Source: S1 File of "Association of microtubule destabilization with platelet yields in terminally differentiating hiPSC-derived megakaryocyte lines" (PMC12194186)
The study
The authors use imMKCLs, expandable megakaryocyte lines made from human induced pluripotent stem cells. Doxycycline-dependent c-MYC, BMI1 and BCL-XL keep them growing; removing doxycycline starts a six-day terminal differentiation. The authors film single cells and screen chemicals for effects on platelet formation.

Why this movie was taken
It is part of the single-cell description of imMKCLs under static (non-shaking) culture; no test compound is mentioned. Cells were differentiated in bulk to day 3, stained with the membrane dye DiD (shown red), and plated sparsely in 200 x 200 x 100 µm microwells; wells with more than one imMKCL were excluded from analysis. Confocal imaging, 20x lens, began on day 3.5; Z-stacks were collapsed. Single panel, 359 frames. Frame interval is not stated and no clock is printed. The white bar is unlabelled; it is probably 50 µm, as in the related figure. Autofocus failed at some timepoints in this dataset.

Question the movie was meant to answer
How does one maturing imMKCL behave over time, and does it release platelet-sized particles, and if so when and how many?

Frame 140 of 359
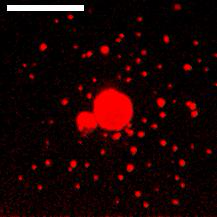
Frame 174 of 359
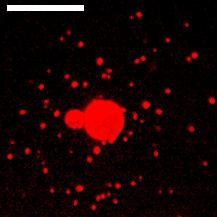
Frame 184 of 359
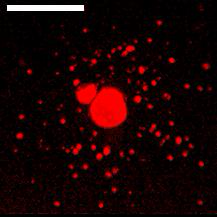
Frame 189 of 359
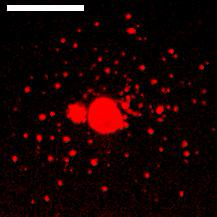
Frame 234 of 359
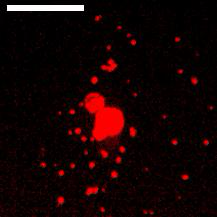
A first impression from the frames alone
Second release after a long pause: whole rods come off first and shorten or divide later. Seen: no shafts from about 108 to 184, then strands on the body (185-189), free rods or hairpins 20-28 µm long (about 215), lumpy shorter pieces (226-236) and finally single particles. In the first wave, shafts turned into particles next to the cell within a few frames. Inference: detachment and fragmentation are separable steps, and in the second wave detachment comes first. This may reflect weaker scission machinery or surviving microtubule bundles. One cell thus shows two release modes, so a single release time per cell would miss the second.

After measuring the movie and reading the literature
A second, slower platelet release with free rods
In one filmed well, after an explosive burst of platelet-sized particles and a quiet spell of about 80 frames, release starts again, first as small single particles and later also as at least two rods that come free and then shorten or break up.

What speaks against the finding comes first. Rods do not open the second release, and the film cannot show that the first release lacked them. When I copied real rods into the crowded frames after the burst, my detector found only 17-32% of them.

What remains is a real two-part history in one well. A megakaryocyte makes platelets by pushing out proplatelet shafts that end up as particles. Here shafts appear at frames 93-97 and are a cloud of particles by 99. For about 80 frames the large body is round and bare while the cloud thins. Then the count, down to 64, climbs to 91. The large body loses more than a third of its area while the small neighbour stays the same, so the second wave comes from the large one.

Two rods were followed. The first lies at least 14.6 um from the body in 20 of 20 frames, bends and turns, shortens from about 40 to about 20 um and disappears among beads at 222-223. The second comes clear at 219, touches the body again at 222, and lasts as a lumpy piece to 243. But small particles appear beside the body by 180-184 and shafts at 186, whereas clear free rods start only at about 201, when 88% of the area loss is over. Rods are a late minority.

The step order for these rods, detach and then divide, is established biology, and repeated shedding of fragments by one cell under flow has been filmed. The source paper prints frame 221 of this cell with the rods unmarked and describes a burst. Its counts per cell do not separate episodes.

In the 4x movie, 5 of 93 subclone wells and 0 of 62 bulk wells rise twice; only one of the five is a clear single-body case. A second release therefore exists but looks uncommon, and rods cannot be resolved there.

'One cell, two modes' stays unproven. The well holds two bodies, neither is visibly depleted by the burst, and there is no nuclear stain. Scission machinery and microtubule bundles are untested. The practical caution, that one release time per well can miss a later episode, holds for this well and that one. The decisive tests, which cannot be run here, are the original Z-stacks with nuclear and tubulin labels.

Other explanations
(1) Two cells or lobes acting in turn. For: burst shafts start on the side next to the small body; the large body is bigger after the burst (406 to 550 um2) and so was not visibly depleted by it; the second wave comes from the large body; 3 of 5 repeat wells hold touching bodies. Against: the small body is not depleted by the burst either (113 to 141 um2; the two were separable in only 7 of 11 and 5 of 8 of those frames); authors excluded wells with more than one imMKCL; one single-body well in S2 does show two bursts. Needs a nuclear stain; cannot be run. 40%. It removes 'one cell, two modes', not the rods.
(2) Same two steps in both waves, first-wave rods short-lived or hidden. Implant recovery there is only 17-32%, so open. 35%.
(3) Rods tethered out of plane. Needs Z-stacks; not available. 5% for A, about 20% for B up to 222.
(4) Rods drifted in from a neighbouring well: a strand lies under this body just before A; 5%.
(5) A dying cell shedding filaments and blebs: vacuolated small body and shrinking, denser large body fit; no viability dye. 20%, can coexist.

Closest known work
Nearest: PMC7614665 (opened; CRLF3): preplatelets resembling shafts, barbells or giant platelets are shed whole and divide later, a separate microtubule-dependent third stage; long beads-on-a-string pieces were already reported in culture. Same: detachment before fission. Differs: mouse knockout blood, no repeated release by one cell.
PMC6194603 (opened): reviews reversible preplatelet/barbell conversion and films severed barbell-like structures.
PMC4761988 (opened): one anchored megakaryocyte under flow sheds a six-bead string and later pieces in successive ruptures. Same: repeated fragment release. Differs: shear, no long quiet phase.
PMC10572188 (opened): buds versus proplatelets as two modes in mouse embryos; I found no switch within one cell in the passages read.
PMC11183101 (opened): imMKCL bioreactor, not informative. PMC6211653: search only.
Left as new: a quiet interval between two releases in one well under static culture, with the 20-frame history of one free rod.

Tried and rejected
Skeleton length alone as a rod detector: fires on chance rows of beads in the dense cloud. Stricter filter: low sensitivity in that cloud by implant test, so it cannot prove absence there. First gap measurement gave 0 um everywhere because a zero-iteration dilation filled the frame; corrected in a check. Elongated objects at 4x: static reflections. Body dye budget: saturated, not attempted. Rods as start or main source of wave two: rejected by timing. My earlier 'at least three' repeat wells: narrowed to 1 clear single-body well.

